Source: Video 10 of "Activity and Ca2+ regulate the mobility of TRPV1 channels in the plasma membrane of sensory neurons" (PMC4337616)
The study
The authors use TIRF microscopy, which lights only about 100 nm next to the coverslip, to record the activity and position of single TRPV1 channels in mouse dorsal root ganglion neurons and cell lines. TRPV1 is a calcium-permeable channel opened by capsaicin.

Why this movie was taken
It is the wider view of a cell in which one small region was analysed for both channel position and calcium entry. A HEK293T/17 cell transiently expressing TRPV1-GFP at low level is held at -40 mV by whole-cell patch clamp. The pipette loads Fluo-4 (0.2 mM, brighter when calcium rises) and the calcium chelator EGTA (10 mM). The bath holds 2 mM calcium; 100 nM capsaicin is perfused, with imaging begun at the start of perfusion and slow solution exchange. GFP and Fluo-4 are both excited at 488 nm and appear together in one greyscale image. The box marks the approximate analysed region. About 33 frames per second; printed clock 0.00 to 10.58 s. Scale bar 5 µm.

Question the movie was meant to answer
How does fluorescence at individual spots and across the cell footprint behave over time during capsaicin perfusion?

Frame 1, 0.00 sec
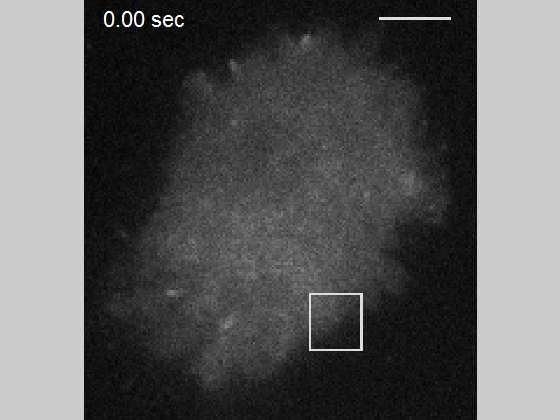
The HEK cell is at rest, its TRPV1 channels probably almost all closed, because perfusion has only just begun and little capsaicin can have reached them. TRPV1 is a tetrameric cation channel; capsaicin crosses the membrane and binds within its transmembrane region, favouring the open pore. At -40 mV, with 2 mM calcium outside and very little inside, each opening should drive calcium inward. Fluo-4 beside the pore would bind it and brighten, while 10 mM EGTA captures calcium that diffuses away, so a signal from one channel should stay local and fade soon after closure. The experiment asks where and when such signals appear, and whether the whole cell eventually fills with calcium.

For now the adherent membrane, about 25 µm across with an irregular, lobed margin, gives a dim, fairly even glow, consistent with calcium-poor Fluo-4 in the thin cytoplasm above the glass plus some GFP. A few small brighter spots lie mostly toward the margins. They may be TRPV1-GFP channels or clusters, GFP in vesicles near the membrane, or local calcium; with both fluorophores in one image, a single frame cannot separate these. Persistence would favour GFP, rapid flicker calcium entry. The boxed region straddles the cell edge and shows no distinct bright spot yet.

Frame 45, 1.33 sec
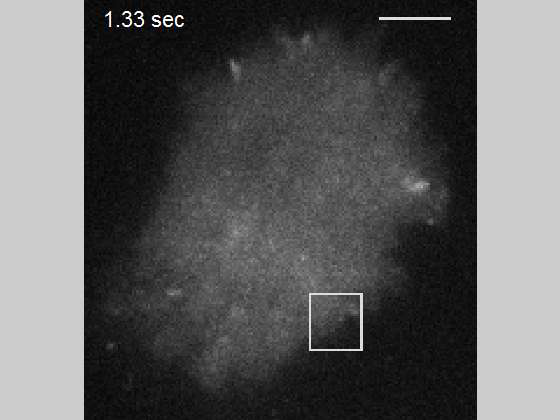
Calcium is probably entering at a few places along the cell margin, while calcium across the footprint stays low. A patch at the margin beside the notch above the boxed region, only faint at the start, lights within about 0.1 s and then stays bright. The spot at the upper-left margin is lost within 0.1 s, returns at about 0.5 s and persists, drawn out to about a micrometre. A spot at the top margin blinks off briefly near 0.4 and 1.0 s, and a small point beyond the lower-left margin flickers repeatedly. A spot in the lower part of the cell is gone within 0.1 s.

This on-and-off behaviour fits channels opening and closing better than stable GFP, and the elongated shapes could be Fluo-4 filling narrow membrane folds. A long-lasting patch suggests prolonged opening or several channels acting together, though a GFP-bearing vesicle or membrane moving closer to the glass could look similar. Capsaicin may barely have arrived, so spontaneous or endogenous channel openings also remain possible.

The whole footprint brightens by some 5–10%. Most calcium leaving the sites is therefore probably captured by EGTA, but a slow background rise, from influx or from dye still loading, has begun. The boxed region shows only faint, brief specks, too weak to interpret.

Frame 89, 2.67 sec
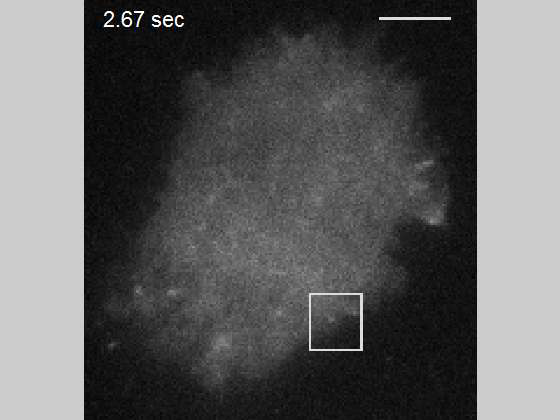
Calcium entry at the margin above the boxed region probably switches off at one site while continuing at its neighbours. The patch there dims briefly near 2.05 s, recovers, then drops to a faint remnant at about 2.65 s. A narrow streak beside it, lit from about 1.9 s, and the lip of the notch, which flickers on from 2.0 s, remain on. A quick loss fits channel closure, with EGTA and diffusion clearing the local calcium. The patch is more than a micrometre wide, so bleaching of one GFP is an unlikely cause, and its neighbours' persistence argues against a focus change, though local membrane lifting remains possible.

The upper-left marginal spot also goes out, at about 2.46 s. In the lower left, a glow about a micrometre wide pulses between 1.64 and 2.55 s, and a similar glow in the lower lobe is lit from about 2.2 s, so calcium probably also enters away from the margin. By contrast, a small spot near the lower-left margin holds its place throughout, making it a better candidate for TRPV1-GFP or a vesicle; the point beyond it blinks off near 1.7 s.

The footprint is now about 15% brighter than at the start, a slow broad rise beneath the local signals. The boxed region has a faint spot, not yet convincing.

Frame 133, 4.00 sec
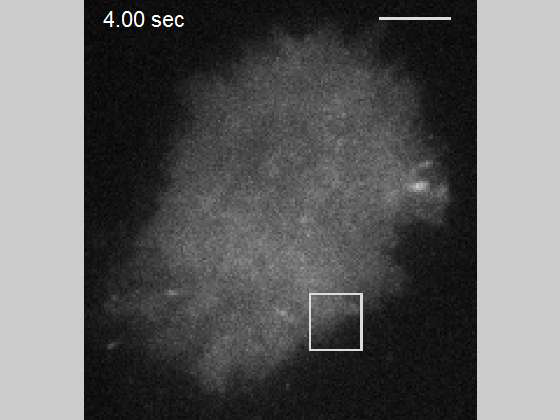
Calcium entry probably resumes at the marginal patch above the boxed region. The patch stays faint, with weak flickers, until about 3.2 s, is bright again by 3.33 s and holds to 4.00 s. Return to the same place rules out irreversible bleaching as the cause of its earlier loss and supports channels fixed there that close and reopen. The adjoining streak stays visible almost throughout, so a general focus shift is unlikely, though local membrane movement or a returning vesicle remains possible.

Almost together with the patch, a glow appears about 2 µm farther into the cell at about 3.2 s and stays. Simulations with 10 mM EGTA give free calcium a spread of only about 60 nm around an open channel [PMC6779814], and although calcium-bound Fluo-4 can drift farther, a distinct glow at that distance is more likely a separate group of openings.

Neighbouring sites behave independently: the notch lip and the lower-lobe glow darken by 2.88 s, and a spot farther up the margin flashes only between about 3.0 and 3.25 s, suggesting brief local entry. Two small spots near the lower-left margin persist, keeping TRPV1-GFP or vesicles plausible, while a third nearby is gone by 2.88 s.

The footprint has gained a little over 20% since the start, so local entry sits on a slow cell-wide rise. The boxed region's faint spot is lost.

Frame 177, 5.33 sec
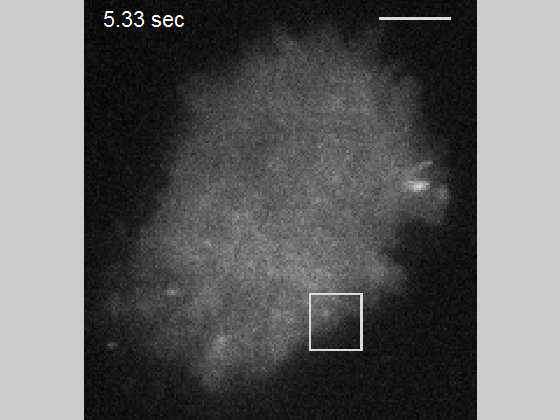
Calcium entry at the marginal patch probably shuts off and restarts within a quarter of a second, while a new site lights in the lobe between the notch and the boxed region. The patch goes dark at about 4.87 s and is fully bright again by 5.12 s. The streak beside it and the glow 2 µm inward stay lit through that gap, so the glow has its own source rather than being calcium spilling from the patch, and a general focus change is ruled out. A clean loss and return fits channels closing and reopening together, or one dominant channel.

The lobe steps up at about 4.25 s. Its glow then weakens and fluctuates but stays above its earlier level through 5.33 s, suggesting continued, intermittent entry. At about 1.5 µm wide it is broader than one GFP-tagged channel should look. It fits Fluo-4, which typically holds calcium for milliseconds, long enough to diffuse about that far, though membrane settling closer to the glass could mimic it.

Sites are lost as well as gained: the top-margin spot fades out by about 4.4 s, while the lower lobe lights again near 5.3 s where it glowed at 2.2–2.8 s. This is turnover, not yet clear recruitment. The two lower-left spots persist as GFP or vesicle candidates.

The footprint is about 30% brighter than at the start and still rising slowly. A faint speck in the boxed region is uncertain.

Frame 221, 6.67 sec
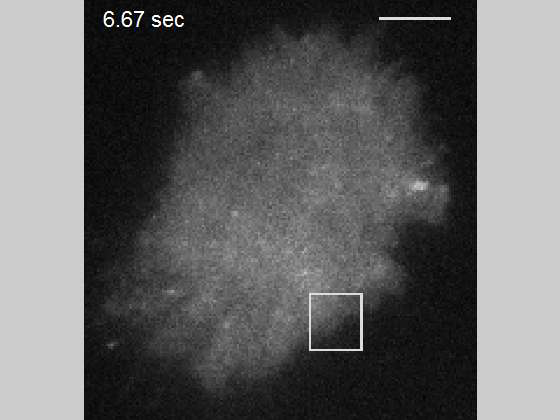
Calcium probably now enters within the boxed region: the cell edge there brightens between about 6.34 and 6.64 s. In a close-up movie from the same study whose bursts match this region, one GFP-tagged TRPV1 channel is tracked into this burst, which supports a single channel opening rather than membrane movement.

Beneath the cell body, a compact, elongated site lights at about 5.76 s and goes out at about 6.58 s. It lies where a spot faded within the first 0.1 s of the movie, so it is a site returning after more than five seconds. Its fixed position and abrupt changes fit channel opening and closure, although a GFP-bearing vesicle near the glass remains possible. The lower-lobe glow, about a micrometre away, went out by about 5.75 s.

Other sites also recur. The spot farther up the margin flashes at 6.15–6.5 s where it flashed near 3.1 s, the upper-left spot flares at 5.6–5.9 s, and the top-margin spot relights from about 6.25 s. The marginal patch stays active while its streak is off from about 6.3 s. The inner lower-left spot, so far the best GFP candidate, vanishes for about 0.3 s from 5.35 s and then returns, which rules out bleaching and makes a calcium signal or local membrane movement plausible there too.

The footprint is about 40% brighter than at the start, so EGTA no longer keeps the signal purely local, unless dye loading explains the rise.

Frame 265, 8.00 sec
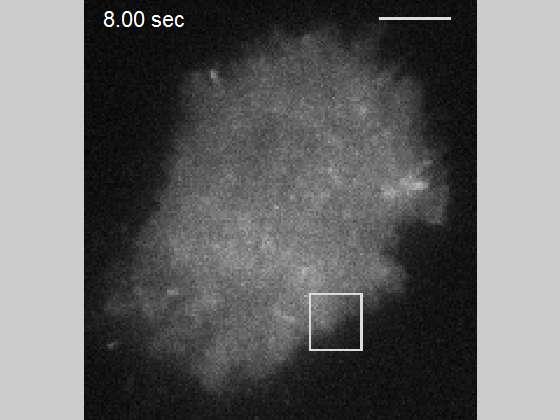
Calcium probably enters again within the boxed region, in a longer burst. The cell edge there, quiet since its short burst at 6.3–6.6 s, brightens at about 6.97 s, stays lit and goes out at about 8.0 s. A small bright point sits within a glow about a micrometre wide, as expected for Fluo-4 brightest near an open channel and spreading until EGTA takes the calcium. The bright point moves about 0.5 µm inward during the burst, so the open channel is probably mobile in the membrane; an edge simply settling onto the glass would not be expected to carry a point source along.

At the upper-left margin, a new spot appears about 1.2 µm from an already active one at about 6.9 s. Both are present until about 7.3 s, then mainly the newcomer remains, so these are separate sites rather than one moving vesicle. The patch stays active and its streak is lit again from 6.8 s. The site beneath the cell body reopens for about 0.15 s near 7.05 s. Near 7.9–8.0 s the notch lip, dark since about 2.8 s, begins to flicker and the lobe beside it brightens again, so silent sites are reactivating.

The footprint is now about 50% brighter than at the start. This fits many openings whose signals overlap despite EGTA, though continued dye loading could contribute.

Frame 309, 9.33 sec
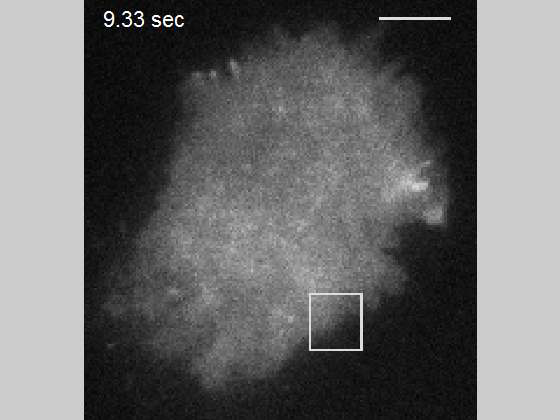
Calcium probably now enters at several old sites at once, and the cell-wide signal begins to climb faster. At the upper-left margin a spot lights at about 8.3 s, about 1.5 µm from its neighbour, and remains bright to 9.33 s. It is the same narrow site that was lit in the first seconds and, apart from short flares, has been dark since about 2.46 s, so this is reactivation rather than a newly recruited site. Its shape fits Fluo-4 confined in a thin membrane fold, though a fold touching the glass could look similar. The two neighbouring spots vary in brightness, and the top-margin spot flickers.

The notch lip flickers until about 8.5 s, then turns on steadily from about 8.8 s and is a broad glow by 9.33 s. Recovery after about five silent seconds supports channels staying there and reopening. The lobe between the notch and the boxed region stays lit, as do the patch and the glow inward of it. Overlap of these sites could explain why the notch-side margin is now the brightest part of the cell.

The outermost lower-left spot drops at about 9.0 s, so bleaching, vesicle movement or channel closure are all possible. The boxed region has no distinct new spot.

The footprint is about 70% brighter than at the start and gains about 15% of its starting level per second, roughly twice the early rate. Such acceleration fits capsaicin opening more channels better than steady dye loading.

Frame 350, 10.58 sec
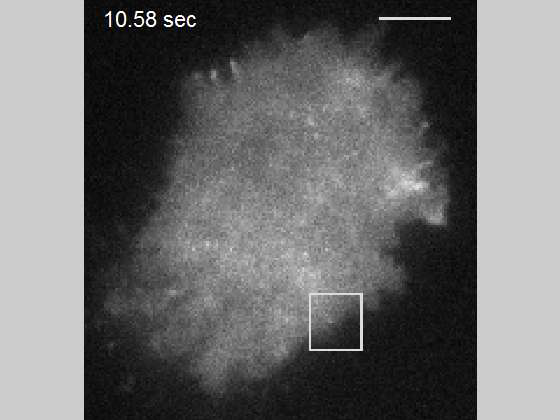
Calcium probably now rises throughout the cell while the long-active margin keeps leaking: the footprint ends at nearly twice its starting brightness, still gaining about 15% of that level per second. The gain is broad and does not spread outward from one site, but it is greatest toward the notch-side and upper margins. This fits many TRPV1 openings together outpacing EGTA, or keeping much of the Fluo-4 near the membrane calcium-bound.

Brief, scattered signals continue beneath the cell body. A spot just inward of the boxed region is clear at 9.55 s and weaker by 9.76 s. Two near the cell centre, about 2 µm apart, stand out at 9.94 s and are largely gone by 10.15 s, and another appears farther up at 10.58 s. Such short signals fit TRPV1 openings cut off by closure and EGTA, though vesicles or noise could explain the faintest.

Along the margin, the spot well above the notch flashes near 10.0 s and again from about 10.35 s, where it flashed near 3.1 and 6.3 s, a third bout at one fixed place. At the upper left, the second of the three neighbours drops out between about 9.6 and 9.9 s while the one that relit at 8.3 s stays on, supporting independent gating. The patch and notch lip stay lit, with glow reaching inward.

The boxed region shows no convincing new signal. The rising footprint fits slowly arriving capsaicin but does not prove it.

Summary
TRPV1 channels opened by capsaicin should pass calcium inward at -40 mV. Fluo-4 brightens near the open pores, while EGTA captures calcium that diffuses away. At 0.00 s the cell is mostly dim, with a few spots that may be GFP or calcium entry. Within the first second, sites along the margin are already switching on and off independently. The patch above the notch lights by about 0.1 s, fails at 2.65–3.2 s and again at 4.87–5.1 s while its neighbours stay lit, and otherwise remains active. The notch lip is dark from about 2.8 s, flickers from 7.9 s and is steady from 8.8 s. The upper-left spot goes out at 2.46 s and, apart from short flares, relights only at 8.3 s. Brief sites occur beneath the cell body throughout, about as often early as late. The boxed region lights at 6.34–6.64 s and 6.97–8.0 s.

Beneath this patchwork the footprint brightens from the beginning: by 5–10% at 1.33 s, about 30% at 5.33 s, 50% at 8.00 s and nearly 90% at 10.58 s. The rate roughly doubles after 8 s. Local entry is therefore joined by a broad rise, probably as capsaicin opens more channels and their calcium signals overlap.

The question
The movie answers this in large part. Individual spots fluctuate: many last under a second, some stay bright for seconds, and many return at the same place after seconds of silence. The footprint rises gradually and then faster, over the whole contact area rather than outward from one site, with the strongest local signal at the margin above the notch. Another capsaicin-treated HEK cell from the same study shows the same slow, then faster, rise. This fits progressive TRPV1 activation by slowly arriving capsaicin. The movie alone cannot prove it, because GFP and Fluo-4 share one image, no current or control is shown, and continued Fluo-4 loading could also brighten the cell, although steady loading would not explain the late acceleration.

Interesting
1. Long-lived sites favour the margin. TRPV1 may be clustered or held there, or thin folds may concentrate the calcium signal. Other work finds separate trapped, microtubule-guided and freely diffusing TRPV1 pools [PMC4357434]. The pattern is fairly clear, the cause uncertain. Spectrally separate channel and calcium labels plus a membrane marker would test this.

2. In the boxed region the bright point moves about 0.5 µm inward during its second burst, and a close-up from the same study that matches this region tracks one GFP-tagged channel through both bursts. An open channel can therefore probably move while other sites stay fixed. I am fairly sure of the movement, less that one channel makes the whole signal.

3. Sites fall silent for seconds and then reactivate in place, as at the notch lip, the upper-left margin and the spot well above the notch (near 3.1, 6.3 and 10.4 s). This could reflect long closed states, calcium-dependent desensitisation with recovery, or membrane moving off the glass. I am confident of the recurrence, not the mechanism. A membrane marker and simultaneous patch current would help.

4. The footprint rises despite 10 mM EGTA. Simulations suggest EGTA at this level confines free calcium to roughly 60 nm around one channel [PMC6779814], so many overlapping openings would be needed, or influx would have to outpace EGTA. I am sure of the rise, less of its origin. Vehicle perfusion, a TRPV1 blocker, calcium-free bath, BAPTA and simultaneous whole-cell current would separate influx from dye loading.

